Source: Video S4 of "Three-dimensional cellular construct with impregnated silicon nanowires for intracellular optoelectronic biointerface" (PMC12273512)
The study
The authors embed free-standing light-sensitive silicon nanowires in porous 3D scaffolds, culture cells in them, and aim a focused laser at a single nanowire to stimulate a chosen cell while imaging calcium.

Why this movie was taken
It belongs to the tests of cardiac cells. Myofibroblasts isolated from neonatal rat hearts were grown without cardiomyocytes in a nanowire-containing scaffold for 7-10 days and loaded with the calcium dye Fluo-4 (brighter when calcium rises). A 640 nm pulse (10 ms, 10 mW, spot about 0.3 µm) is aimed at one nanowire. Spinning disc confocal; cells above or below the focal plane are not imaged. Left: Fluo-4 signal (green). Right: the same field as dF/F, the relative fluorescence change, in false colour that appears to run from blue (low) to red (high). No clock, scale bar or stimulation mark is visible in the frames checked; frame interval not stated. If the match is wrong, this is the myofibroblast-cardiomyocyte co-culture movie (Video S5).

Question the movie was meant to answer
Does calcium change in these cells around the laser pulse, and if so where, when and for how long?

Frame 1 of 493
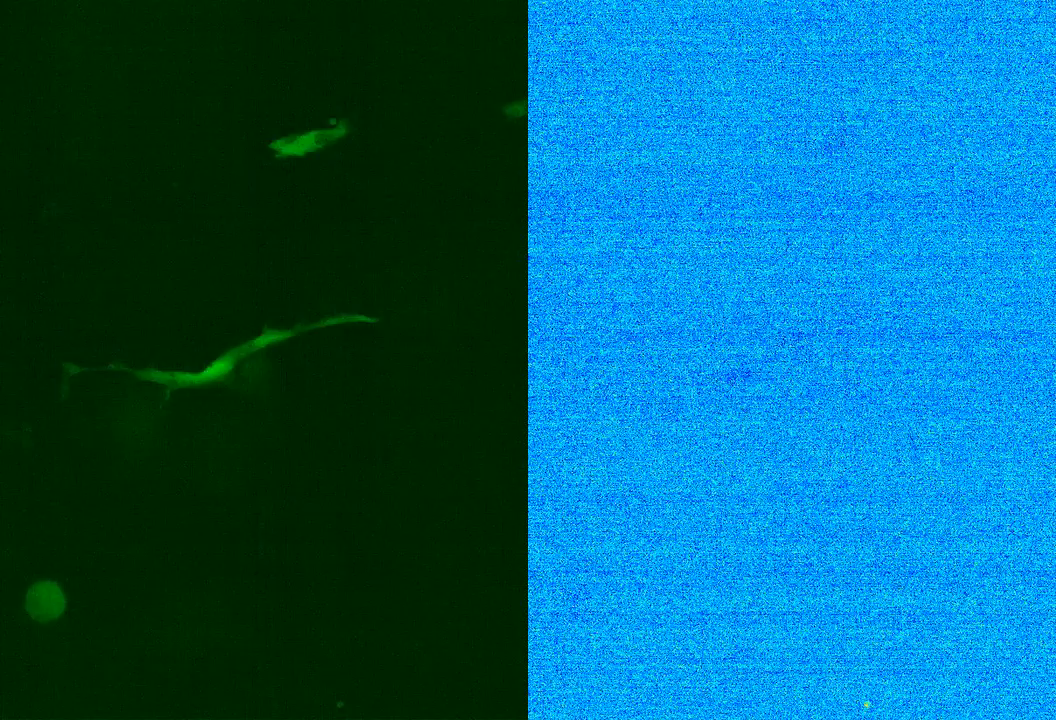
Cardiac myofibroblasts, the contractile, matrix-making cells that arise from heart fibroblasts, are growing here without cardiomyocytes in a porous scaffold. One in-focus cell is long and thin with side branches and a forked end, as expected of a cell stretched between attachment points in three dimensions. A shorter, ragged cell lies above it, and a smooth round one below is probably weakly attached or unhealthy. Gaps between them show no visible contacts, though bridges could run out of focus.

Myofibroblasts do not fire cardiac-type action potentials. At rest they keep cytosolic calcium near 100 nM by pumping it into the endoplasmic reticulum and out of the cell; calcium rises when IP3 receptors release the store or plasma membrane channels open. The laser will test whether one nanowire, turning light into a local electrochemical or thermal stimulus, can trigger such a rise and whether it reaches neighbours.

The cells now look quiet. Fluo-4 fills them, brightest in the elongated cell's thick middle, which may reflect thickness and dye load rather than high calcium. Relative fluorescence is flat, dipping faintly at the two spread cells, perhaps because the baseline includes later, brighter frames. No cell shows a calcium rise yet.

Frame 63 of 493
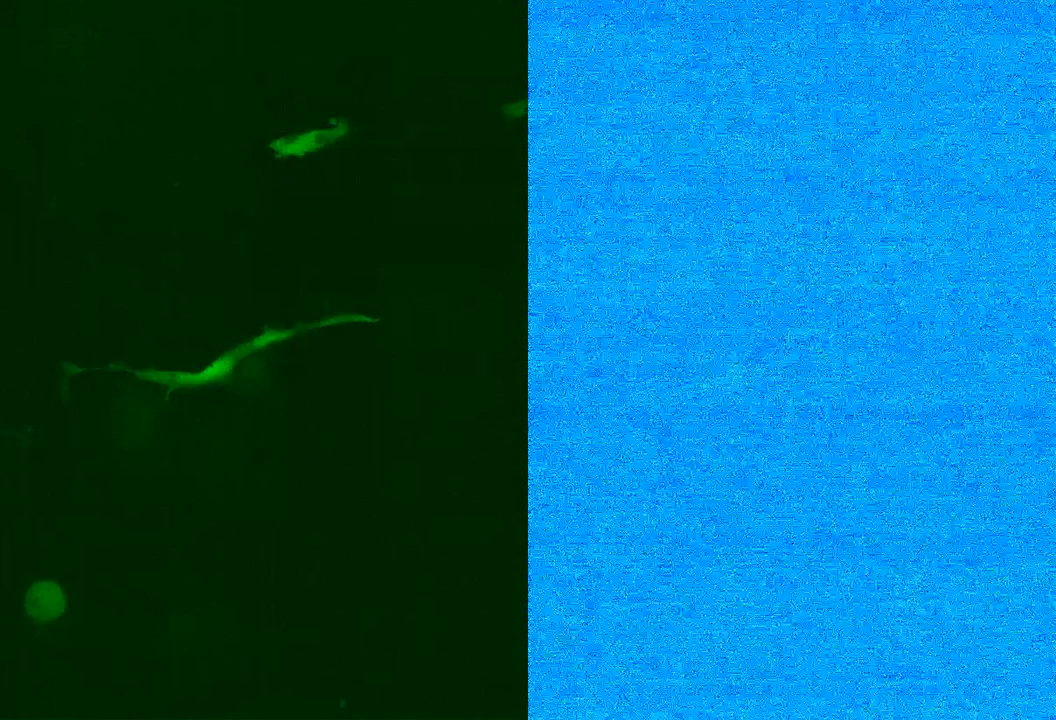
The myofibroblasts stay at rest through this interval, holding cytosolic calcium steady. Fluo-4 keeps the same pattern in the elongated cell, the ragged cell and the round one, varying by only about 1% in each cell body after the first few frames, and relative fluorescence stays flat where the cells lie. No frame in this stretch shows a wave, a local hotspot or a spontaneous oscillation. Pumps such as SERCA and PMCA are probably balancing leak from the store and across the membrane. Rat subcutaneous myofibroblasts often oscillate spontaneously every one to two minutes, but cells grown isolated from each other did not (PMC3653915), so the quiet here may reflect sparse growth or simply a short recording.

The elongated cell also keeps its outline and forked end, so it neither contracts nor detaches visibly. This quiet stretch gives a baseline against which a later rise would stand out. Nothing shows whether the pulse has been delivered yet.

The faint dip at the two spread cells in the first frame is soon gone, which weakens my suggestion that later, brighter frames had raised the baseline.

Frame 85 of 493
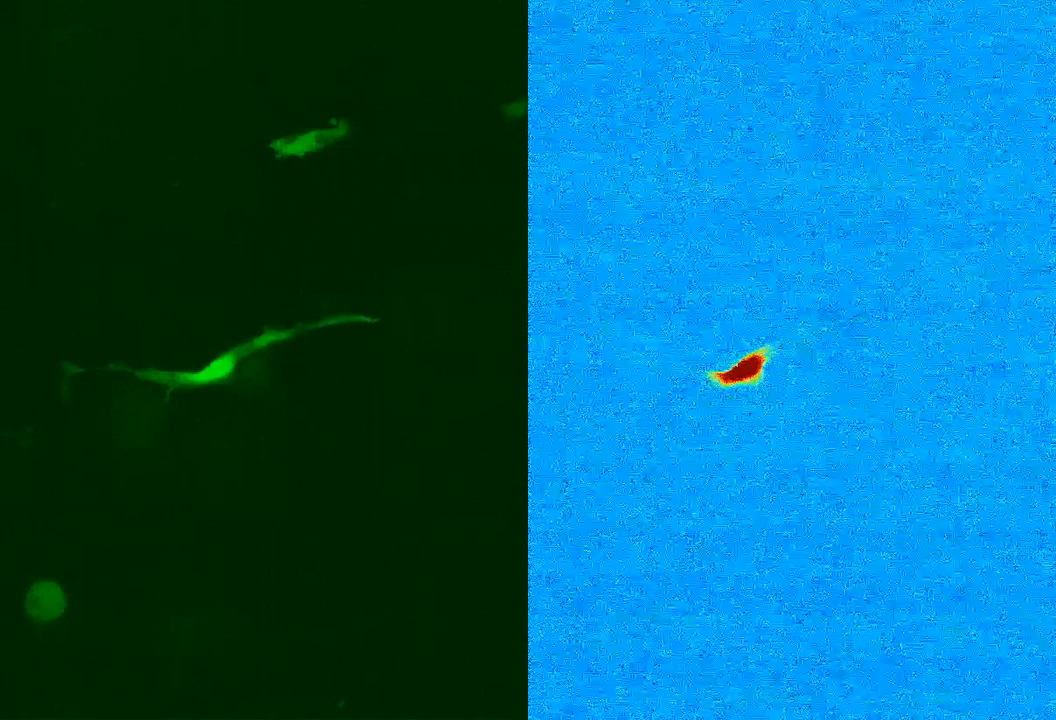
The elongated myofibroblast has abruptly raised calcium in its thick middle. Between frames 82 and 83, a single step because the movie repeats each recorded image about 1.6 times, relative fluorescence there goes from baseline to the top of the scale and Fluo-4 brightens in the same place. By frame 85 the rise only touches the bases of the two long processes. The ragged cell and the round cell stay flat.

No mark shows the pulse, but the rise follows about 50 recorded baseline images, and the first response starts at the same count in two other movies from this study. Such shared timing makes a scheduled laser pulse much likelier than spontaneous release, though it cannot show that the nanowire, rather than light alone, was needed. The rise fills the thick part of the cell, much larger than a 0.3 µm spot, so it is more than light scattered from the wire. Calcium probably enters through the locally disturbed membrane or leaves nearby endoplasmic reticulum, with IP3 receptors amplifying it; these frames cannot separate the sources.

Just before, faint paired gains and losses flickered along the spread cells, as very slight movement would produce.

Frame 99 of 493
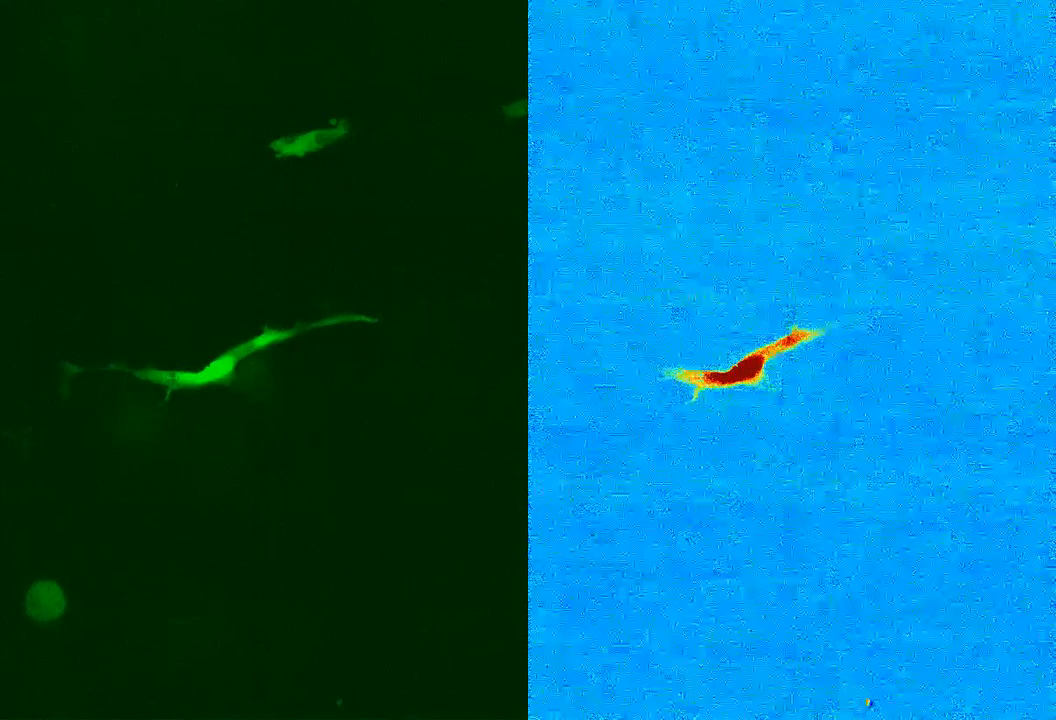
The elongated myofibroblast is now spreading the calcium rise from its thick middle into both processes. Relative fluorescence advances outward step by step, further along the process with the small swelling than toward the forked end, and enters a short side branch. The middle stays at the top of the scale, so the source is still supplying calcium or removal is lagging; saturation hides any further climb.

The spread is slower than the onset, as expected where buffers slow diffusion, perhaps with IP3 receptors passing release along the endoplasmic reticulum. By the end, parts of the swelling look as high as or higher than the stretch linking it to the middle, but thickness makes that contrast, because background light dilutes relative fluorescence in thin parts. With background subtracted, Fluo-4 has risen by about 70% in the stretch and 45% in the swelling. It therefore falls with distance, as calcium arriving from the middle should, and local release is not needed to explain it.

The far tips have not risen, nor have the ragged and round cells, so the response remains within one cell. Its outline is nearly unchanged, with no visible contraction.

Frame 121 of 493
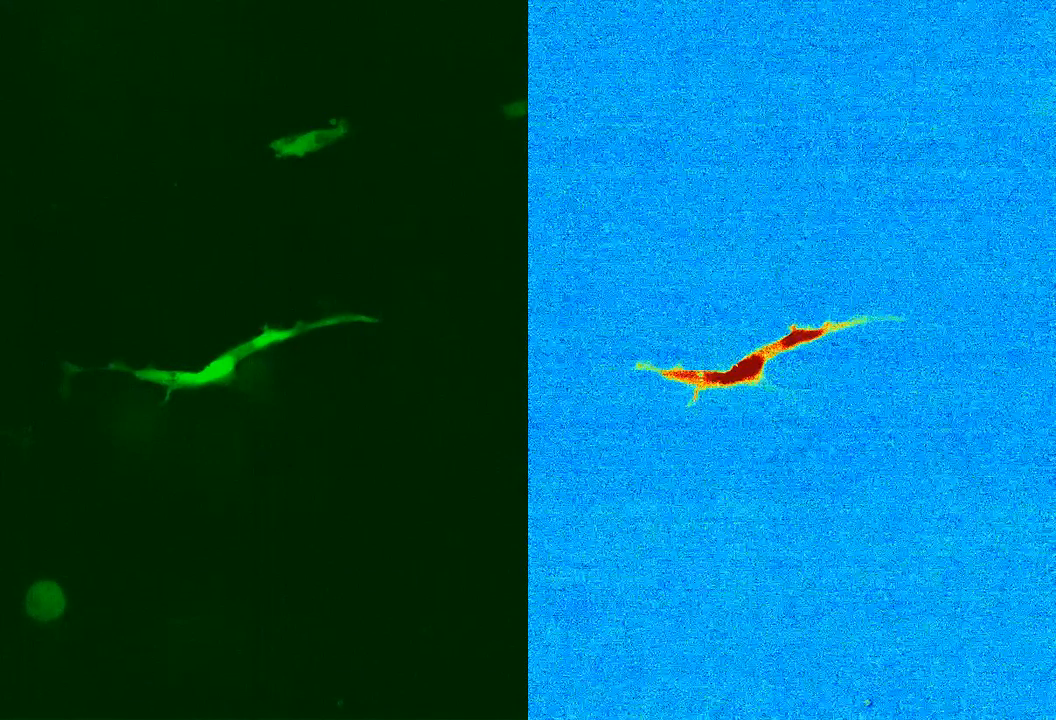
The elongated myofibroblast is carrying the calcium rise almost from end to end. The swelling has joined the thick middle at the top of the scale, and signal creeps along the thin process beyond it, weak but detectable to the tip. On the other side, the broad part of the process climbs and the rise enters the thin stretch before the fork, but not clearly the fork itself.

The swelling and the stretch linking it to the middle have now risen by about the same fraction, roughly 90% once background is subtracted, so the swelling has caught up and does not stand out as a separate release site. The leading edge moves at a little over half its earlier pace and the signal fades gradually toward each tip, which looks more like buffered diffusion than a full-strength regenerative wave, although weak store release could still help it along.

The middle shows no visible recovery, so calcium entry or release probably still matches removal by pumps, although saturation could hide an early decline. The ragged and round cells stay flat, and the responding cell has not visibly contracted.

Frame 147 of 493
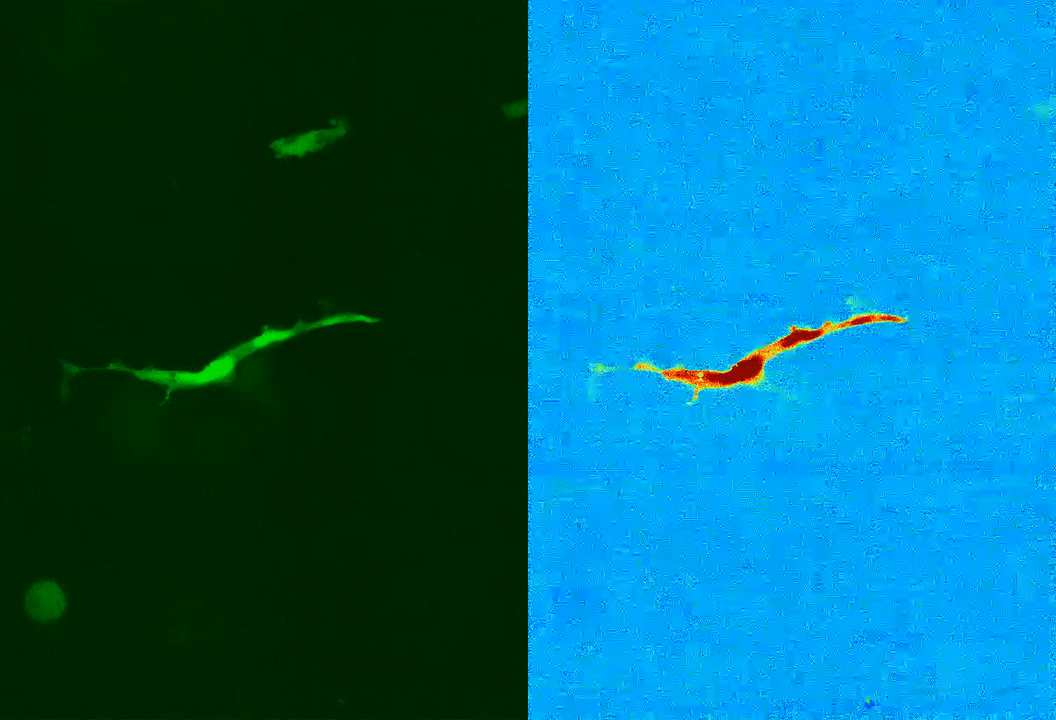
The elongated myofibroblast has now raised calcium along its whole visible length. The thin process beyond the swelling climbs from weak to near the top of the scale, almost to its tip. It looks higher than the narrow stretch feeding it, but background dilutes the narrow part: after subtraction the feeding stretch has risen about 1.6-fold over its resting light and the distal process about 1.0 to 1.4-fold, still falling toward the tip. The gradient therefore fits supply from the middle. The leading edge no longer slows as it crosses this last part, which hints that IP3 receptors along the endoplasmic reticulum add some release; calcium collecting at a closed end could also help.

The forked end responds later and only weakly. Its thin neck probably limits supply. A faint patch beside the distal process brightens together with it and may be an out-of-focus part of the same cell.

The middle shows no visible recovery. The ragged and round cells stay flat, but a partly visible cell at the field edge, far beyond the distal tip, has been brightening slowly since about frame 115 and is now up by roughly 15% without visibly shifting. This may be a weak response to released ATP or through hidden contacts, a spontaneous rise, or a focus change.

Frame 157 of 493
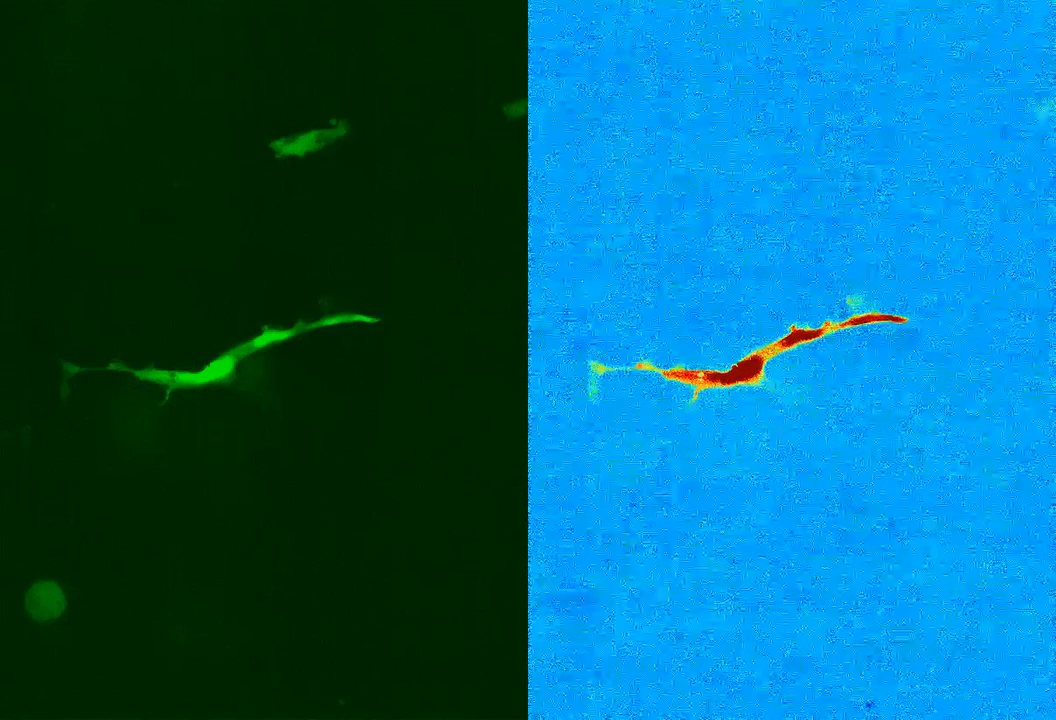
The elongated myofibroblast is extending the rise of calcium into its ends. The distal process now reaches the top of the scale almost to its tip, and its background-subtracted rise is drawing level with that of the narrow stretch feeding it, so calcium is evening out along this process. The fork also rises, most clearly where its arms meet, but has gained only about half of its resting light; calcium is getting through the thin neck, probably by slow diffusion with little amplification.

The thick middle and swelling stay saturated, so any recovery there would be hidden. The broad part between middle and neck looks slightly lower in relative fluorescence, but its Fluo-4 has not fallen, so this is not yet a recovery.

The ragged and round cells remain flat. The cell at the field edge holds its faint gain, so its rise is sustained rather than a flicker, although it is small enough that a focus change remains possible. The responding cell shows no visible shortening despite sustained high calcium.

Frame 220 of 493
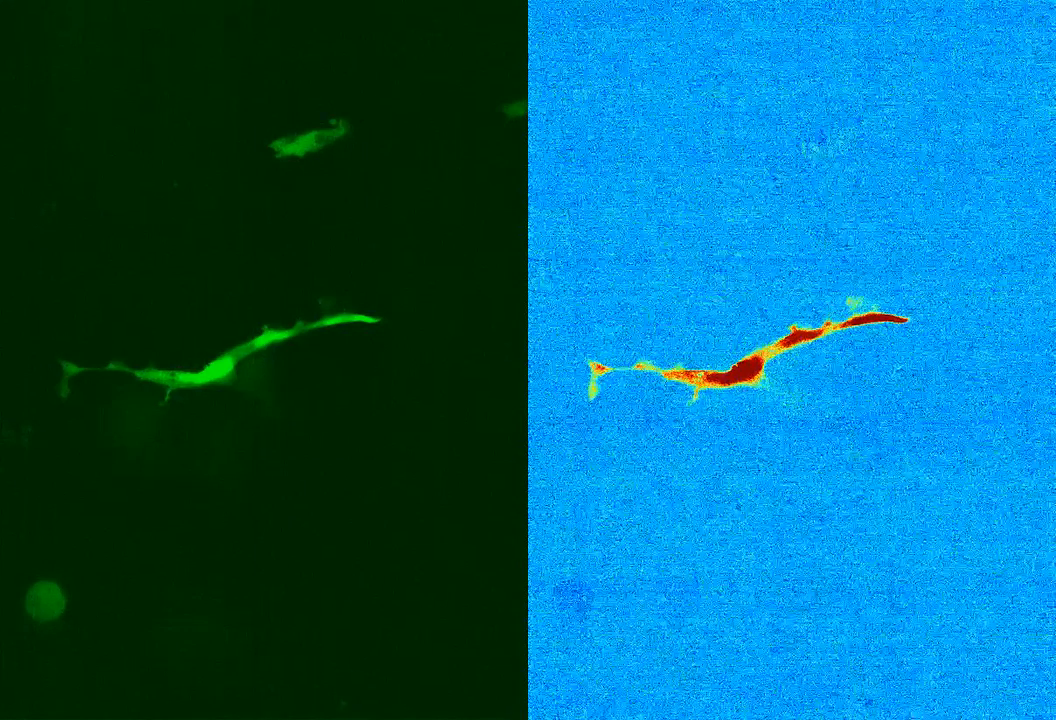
The elongated myofibroblast is moving from spreading calcium to holding it high, with its two ends still filling while the parts near the source begin a slow decline. The distal process keeps climbing until about frame 200, to roughly three times its resting Fluo-4 light, and the fork more than doubles its gain. Meanwhile the stretch beside the middle loses about a fifth of its gain and the swelling's saturated area starts to shrink.

The distal process now exceeds the narrow stretch feeding it by about a quarter, even with background subtracted. Some store release there, or slower removal at a closed end, could explain this.

A finite store would normally be pumped back or out, so the plateau in the middle probably needs continuing entry, through store-operated Orai channels or a membrane leak at the nanowire. In human ventricular fibroblasts, store-operated entry raised calcium two to three times as much as store release did (PMC5374400). Slow pumping is an alternative.

The field-edge cell peaks near frame 170 and returns almost to baseline: a small, slow rise and fall after the main response. That shape fits a weak transient, but its cause is unproven. The round cell dips slightly, perhaps from dye bleaching or leakage; the ragged cell stays within flicker. The responding cell still does not visibly shorten.

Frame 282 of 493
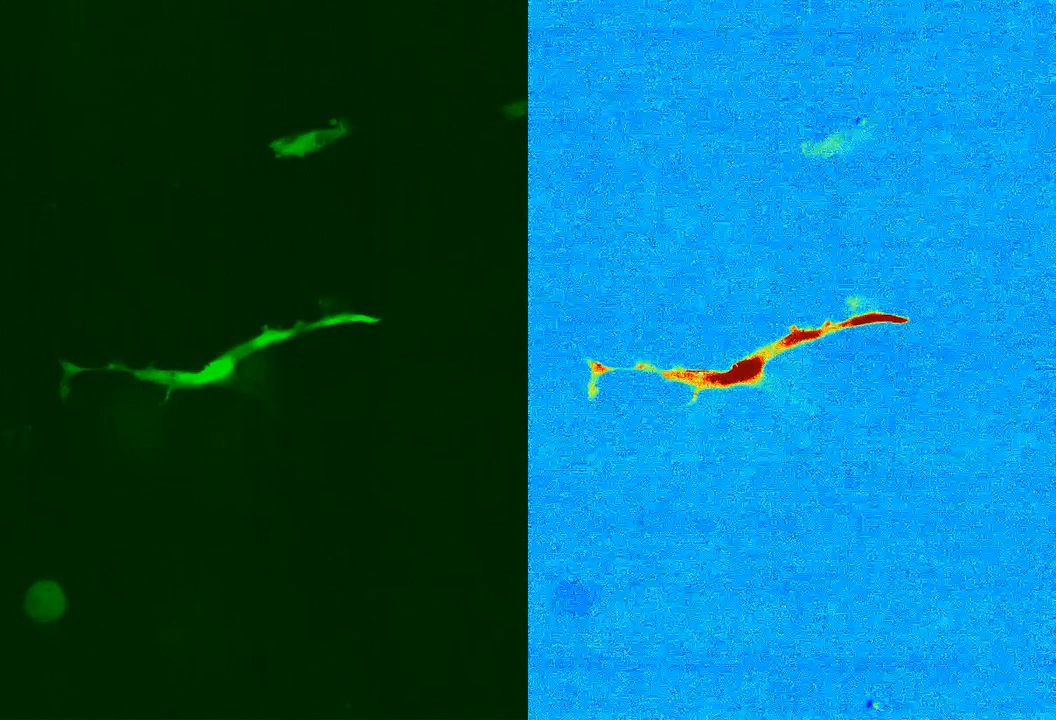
The elongated myofibroblast is holding its calcium plateau with slow local loss, while the ragged cell begins a slow, weak rise of its own. In the responding cell, the thick middle and distal process stay at the top of the scale, the swelling's saturated area keeps shrinking gradually and the fork creeps up a little further before levelling. Supply still roughly matches pumping over most of the cell, which favours continued calcium entry over a single store release, although saturation could hide a slow decline in the middle.

The ragged cell's gain builds gradually from about frame 245 across much of its body, reaching about 6% of its light. It lacks the abrupt focal onset of the first response, so direct stimulation is unlikely. A small loss at its far end shows a slight shift, but the losses are a tiny fraction of the gains, so displacement alone cannot explain a whole-cell brightening; a focus change remains possible. ATP released by the responding cell or a hidden contact could be raising its calcium, but no signal is seen crossing the gap. The field-edge cell rose much earlier although it lies farther from the responding cell, so one messenger spreading evenly outward does not easily explain both. The round cell stays slightly below baseline, arguing against a field-wide brightening.

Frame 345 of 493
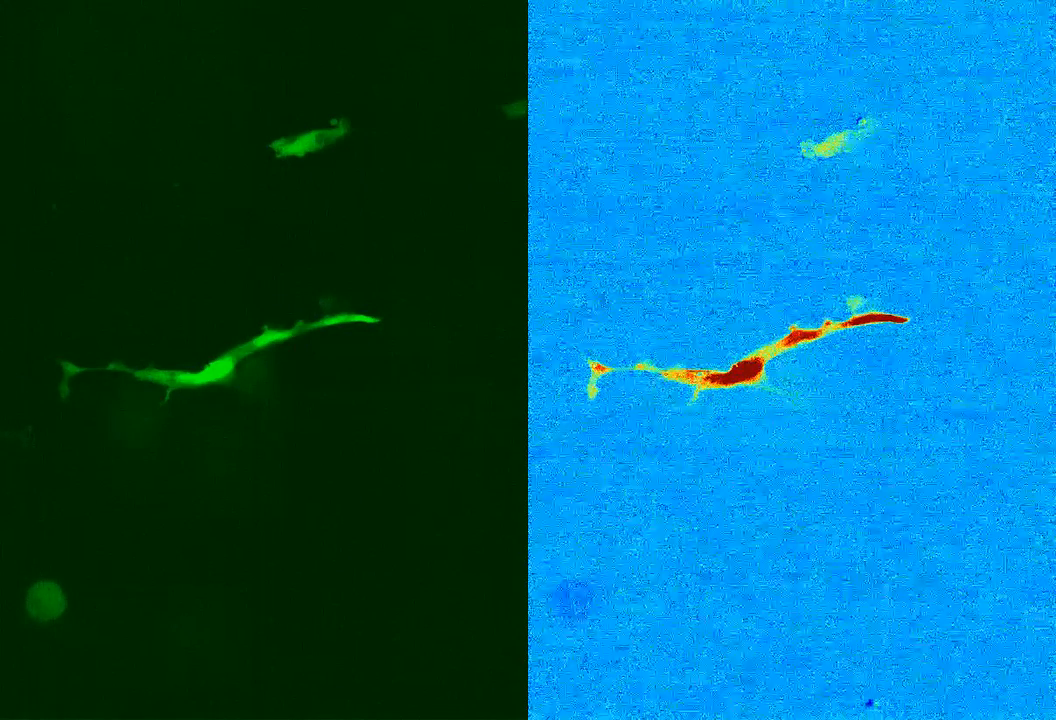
The elongated myofibroblast is still holding high calcium but clearing it further in places, while the ragged cell goes on rising. The swelling has lost about half of its saturated area since its peak, and the stretch beside the middle and the broad part before the neck also drop, so pumps such as SERCA and PMCA are probably overtaking supply there. The thick middle and distal process stay at the top of the scale. The swelling has now lost about a sixth of its gain. Bleaching could account for only part of this: the unresponsive round cell has dimmed by about 5%.

The ragged cell's gain strengthens slowly through its central body and extends toward its far end, reaching about 16% of its whole-cell light by the end. The paired loss is still only a small spot, so movement does not explain it, which favours a real, delayed calcium rise, perhaps from diffusing ATP or a hidden contact, with a focus change as the main alternative. In another movie from this study, a cell beside the responding one also rises slowly and late, well over a hundred frames after the first response. The round cell remains below baseline, so any spread is selective.

